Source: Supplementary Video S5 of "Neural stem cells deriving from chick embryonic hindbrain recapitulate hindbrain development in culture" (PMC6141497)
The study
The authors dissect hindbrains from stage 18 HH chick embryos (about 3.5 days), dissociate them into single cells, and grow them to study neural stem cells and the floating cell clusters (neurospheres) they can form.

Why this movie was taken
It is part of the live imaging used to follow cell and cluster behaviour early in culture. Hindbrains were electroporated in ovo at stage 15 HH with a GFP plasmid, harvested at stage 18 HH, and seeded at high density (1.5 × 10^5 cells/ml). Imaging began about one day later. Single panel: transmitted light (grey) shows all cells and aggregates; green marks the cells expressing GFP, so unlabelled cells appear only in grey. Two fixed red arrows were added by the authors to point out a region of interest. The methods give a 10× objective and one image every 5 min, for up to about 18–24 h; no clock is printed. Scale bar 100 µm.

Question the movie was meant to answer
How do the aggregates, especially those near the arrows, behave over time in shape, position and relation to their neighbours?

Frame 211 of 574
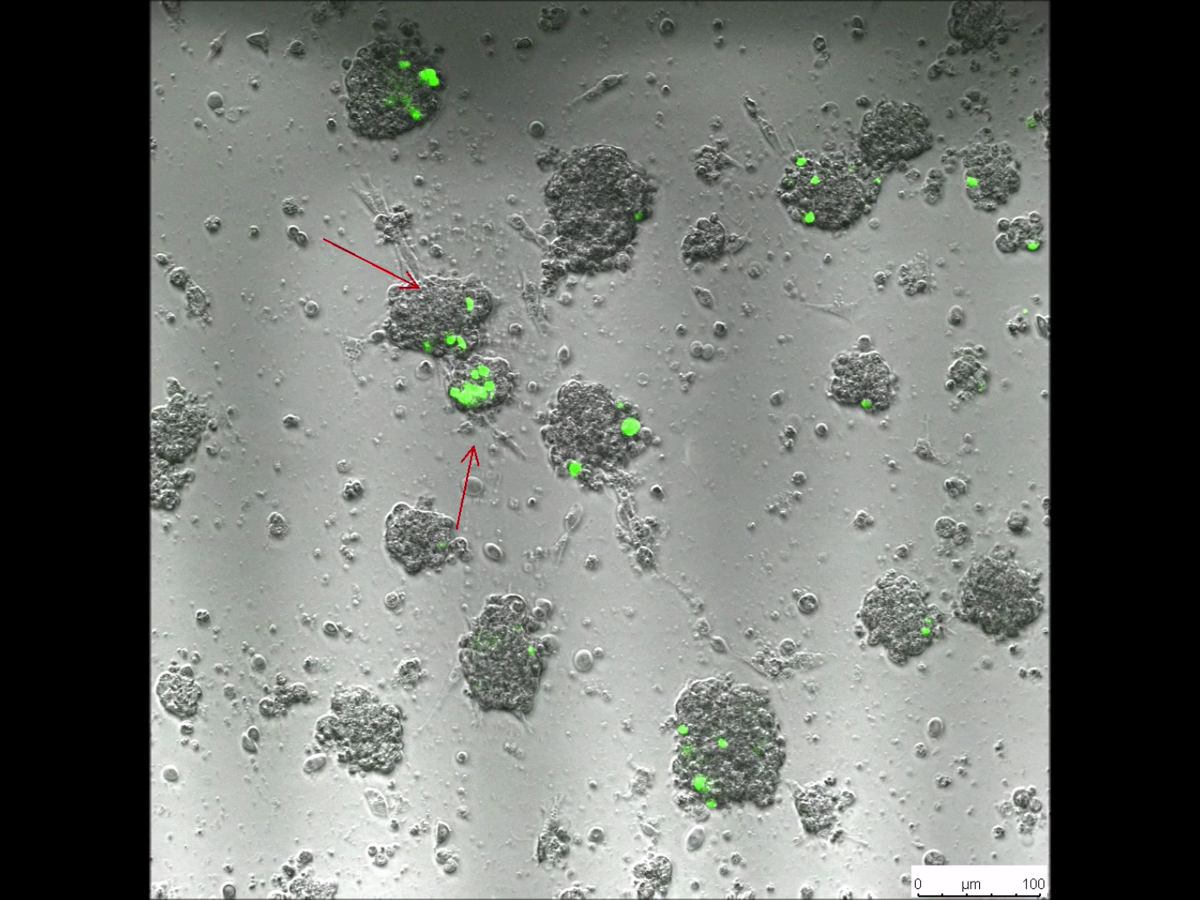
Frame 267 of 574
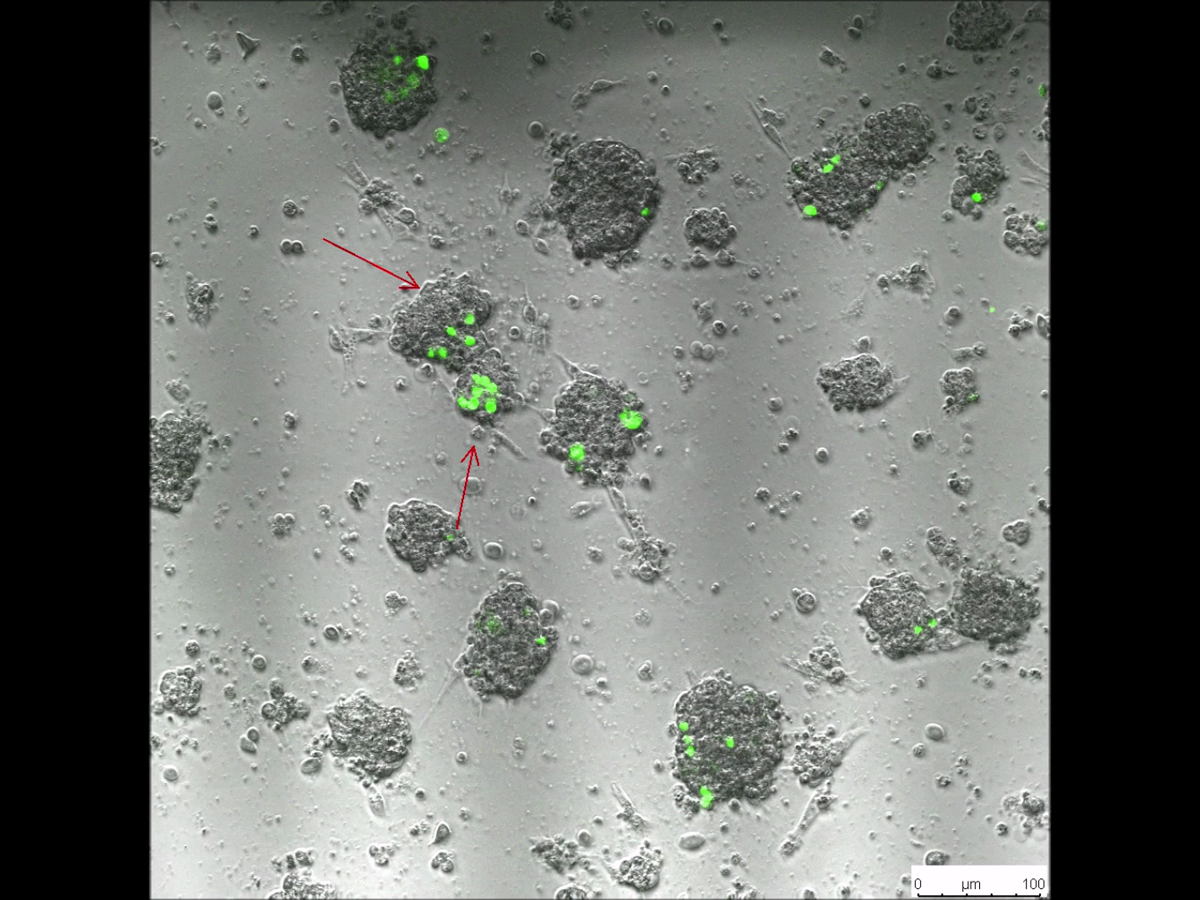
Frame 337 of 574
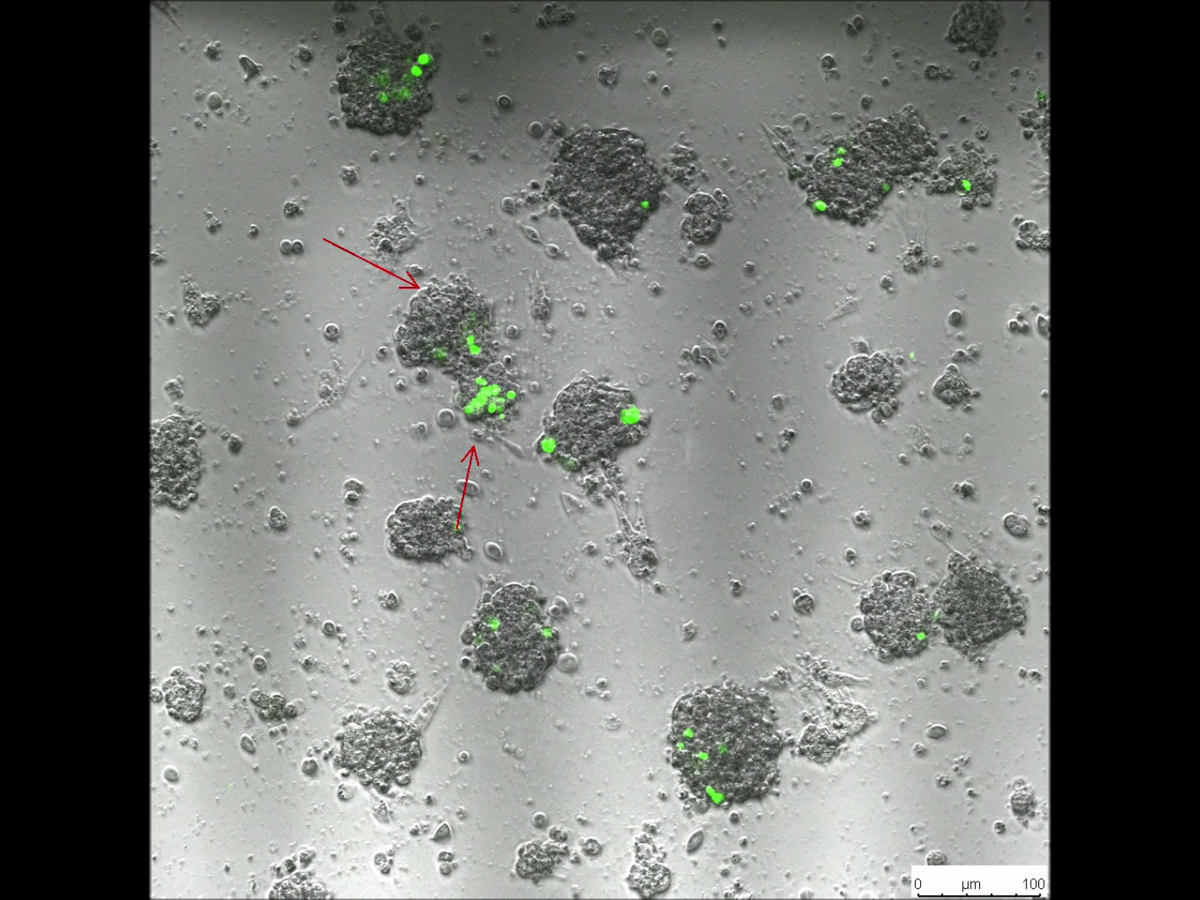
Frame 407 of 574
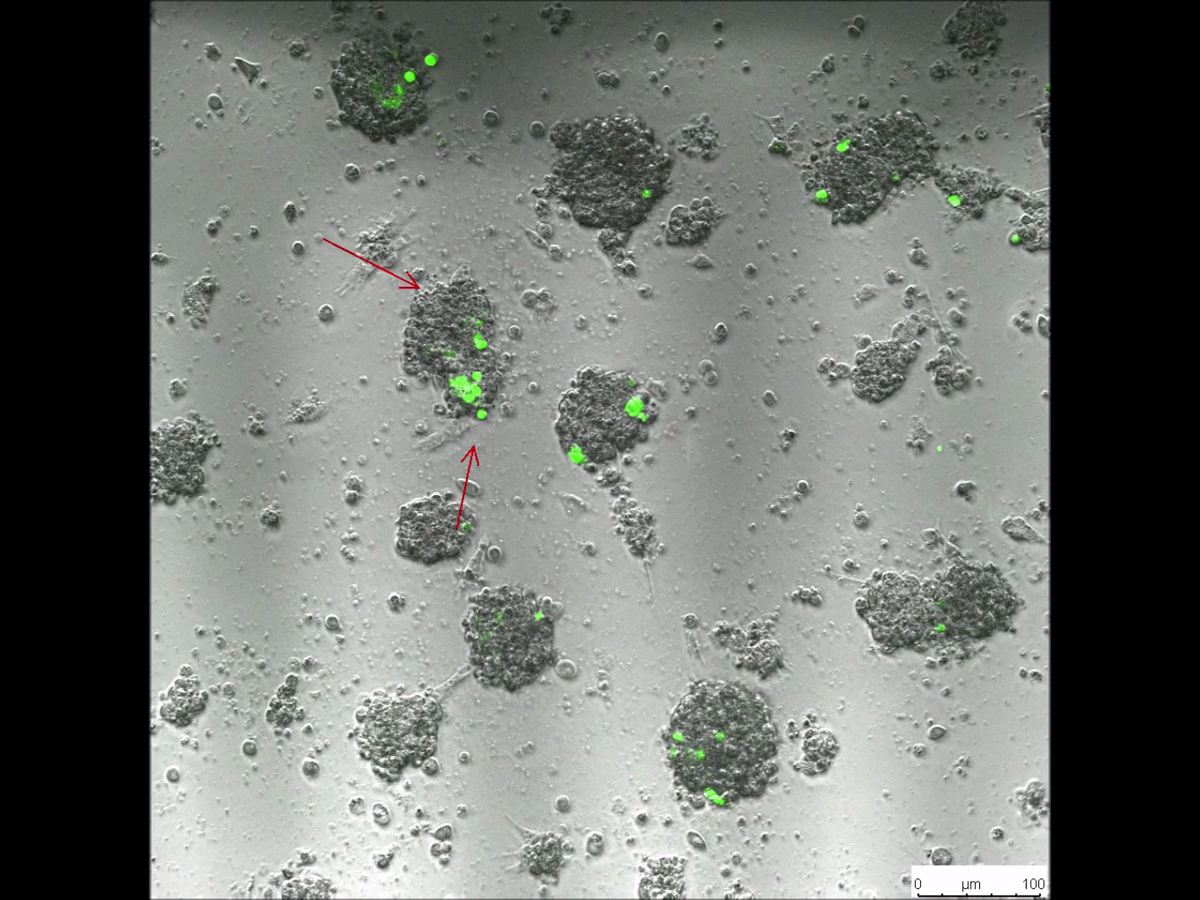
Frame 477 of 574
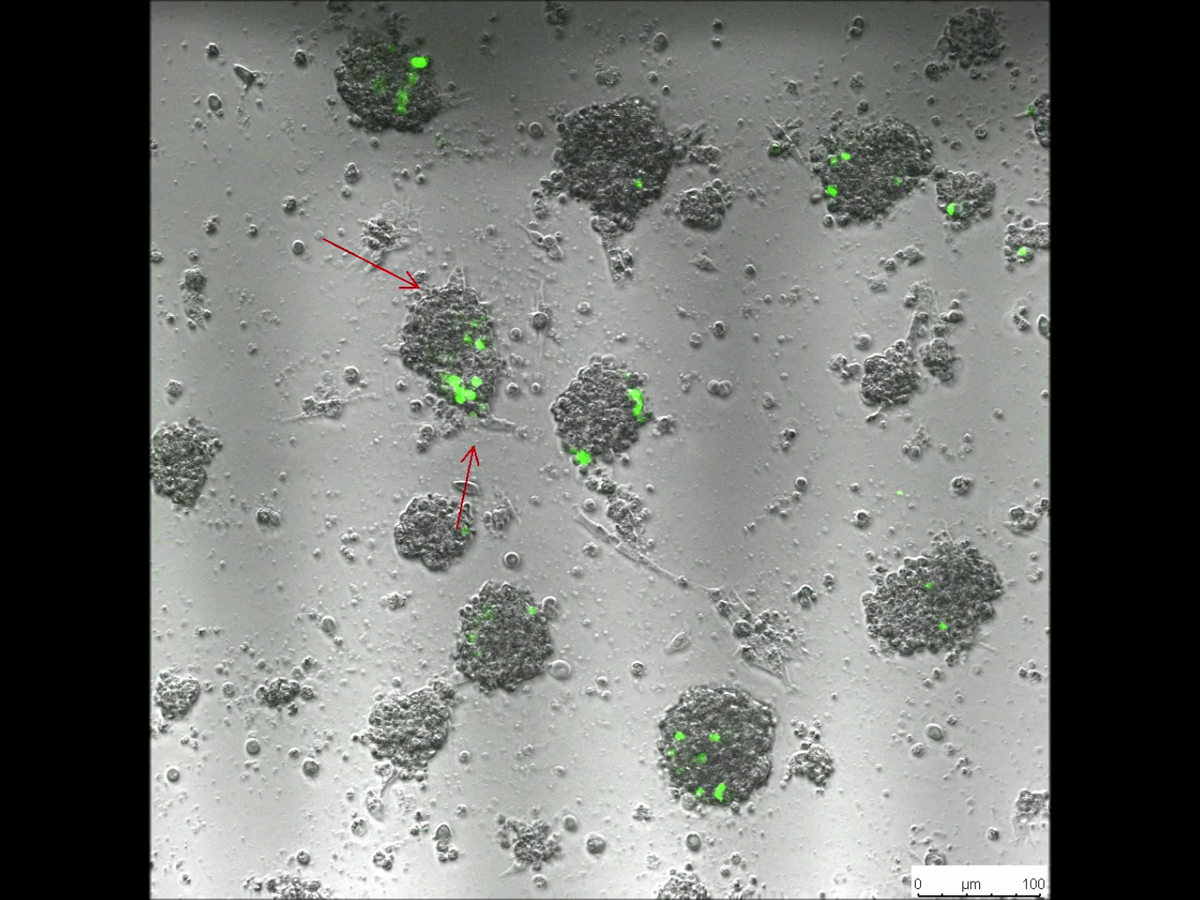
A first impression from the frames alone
A cluster seems to be stretched by a strand and to recoil when the strand is lost. Seen: the two GFP cells on opposite rims act as natural position marks. While a thin unlabelled strand and flat cells reach from the arrowed base toward this cluster (about 301-349), the GFP cell on the facing side shifts toward the arrowed pair by roughly 20-25 µm, but the far-side GFP cell barely moves. My rough readings from the sheets put their spacing about 30% larger near 349 than at 254. By about 396 the strand is gone, the facing GFP cell has moved back, the spacing is near its starting value by 428, and the two bodies sit farther apart. Inference: this resembles loading and release of tension through the strand, a natural version of a cutting experiment. The notes treat tension mostly as a guess from shortening links. The GFP cell could instead have crawled along the rim and back.

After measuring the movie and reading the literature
A shifting rim cell mimics cluster stretch
In one cell cluster, two green cells moved apart by about a third and came back around the time a strand to the next cluster vanished, but the unlabelled tissue between them did not measurably stretch: one green cell changed place, and after the strand was lost the whole cluster slowly shifted about 10 µm.

This is one cluster and one event. The stretch reading needs three tests: does unlabelled tissue stretch, does it shorten after strand loss, and does this repeat? The first came out negative and the second mostly so. The third cannot be run: S4 appears to be the same field with this cluster cut off, and S6 and S9 show no clean strand loss.

The observation is real. Two GFP cells on opposite sides move from 57-60 to 76 µm apart between frames 256-291 and 351, and return to 58 µm by 426. During widening the facing cell goes from 30 to 8 µm inside the cluster's left edge, while the edge moves about 4 µm. Unlabelled texture does not follow: axial strain is +0.3% and +0.2% in a wider grid, against 27% for the GFP spacing. The same trackers recovered added 27% stretches as 23.3% log strain and 30.2%.

Timing also disagrees. The upper thread was lost at 321-326 without return. The lower spindle touched the rim at about 316-331, after the cell had set out, and vanished between 346 and 351, earlier than the reader thought. Spacing then held for about 15 minutes and fell over more than an hour. Laser assays read tension from the interval right after a cut; a very small fast component would be missed here.

The return is less tidy. Over 351-401 all eight texture bins move the same way by 7.5-12.4 µm, with strain -2.3% where an added -12% reads -15.1%. That is a near-uniform shift, unusual in size: top 3% of this cluster's windows, exceeded in 2 of 156 windows from six others. But against my reading, the facing rim and its GFP cell retreat 17 µm together while the far edge moves 9 µm. The outline is about 8-10% longer at 276-356 than before or after, roughly one to one and a half SD of its usual change. Weak deformation below about 10%, especially at the rim, is not excluded.

The body shift fits release of a tether, a pull by the rearranging lower-right tail, or spontaneous movement. Cause is untested, and the event was chosen after looking. The paper shows this movie as fusion in Fig 2E, and reports cells changing place within spheres and bridges between neighbours. Motile, fusing neurospheres are also known elsewhere. I judge the main effect as known cell rearrangement that resembles stretch.

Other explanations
1. Elastic stretch and recoil of the whole cluster (about 5%). For: return follows strand loss; facing rim retreats more than the far edge; outline about 8-10% longer at 276-356 than before or after. Against: null texture strain in both phases with working spike-ins; widening precedes spindle contact; 15-min delay; no return on thread loss (n = 1).
2. Tether restraint without stretch: the strand held the body's position (about 30% as a contributor to the shift; compatible with the best explanation). For: order of events, unusual size, trailing fibre. Against: n = 1, slow, chosen after looking.
3. Local deformation of the facing rim, pulled out then released (about 15%). For: rim and GFP cell retreat 17 µm together at 351-401. Against: the rim moved only about 4 µm outward during widening; the facing texture bins move 7.7-11.6 µm, like the rest. The outermost rim is thinly covered.
4. Pull by the lower-right tail. For: attached and rearranging at 358-428. Against: force unmeasured.
5. Rotation or rolling. Fitted in-plane rotations are up to about 5 degrees with mixed sign, too little for 27%; out-of-plane rolling is untested.
6. Stage drift: excluded for spacing (relative distance, small jitter). Focus change: not separately measured.

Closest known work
Nearest outside the source: PMC10557225 (passages opened): mouse enteric neurospheres and ganglia move, change shape and fuse along neurite bundles, with cells moving in and out. Same: motile linked clusters and moving cells. Differs: tissue, species, no strand-loss measurement in the passages read.
PMC6141497 (opened, source): cells move within spheres; actin-rich bridges. Differs: no strand-loss or strain measurement in the passages read.
PMC3367915 (passages opened): neural progenitors adhere by filopodia whose contraction changes cell spacing; single cells, optical trap.
PMC10366990 (passages opened): laser-cut recoil, tension read from the interval right after the cut; a method contrast in fly embryos.
PMC7387529 (abstract only): spheroid fusion mechanics.
Left as new: only a single, unexplained 10 µm body shift after a strand was lost.

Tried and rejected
First-segmentation aspect ratio rejected because the tail enters the mask; redone with strong opening, where frames 436 on still fail. Automatic multi-cluster segmentation failed, replaced by texture tracking. A debris drift estimate wandered up to about 12 px, inconsistent with multi-region registration, so not used. A check's non-robust fits summed to +1.6% (291-351) and -5.3% (351-391), the latter larger than a check's -3.0% and about one null SD. Median texture match was only about 0.45, so strains under about 5-6% are not resolved; a check's grid is re-seeded at fixed positions, a check's follows the tissue. GFP pair null: 83 other windows, median 60-min change 5.2 µm, 90th percentile 16.9, maximum 24.9, so 16 µm is large, not exceptional; windows overlap. The same pair also gained about 16 µm over frames 61-131, when its far cell moved to the rim. Against ordinariness: the facing cell's 60-min moves reach 29 µm, above the 99th percentile (25.9 µm) of 737 other GFP windows; this is raw movement, including body shift.

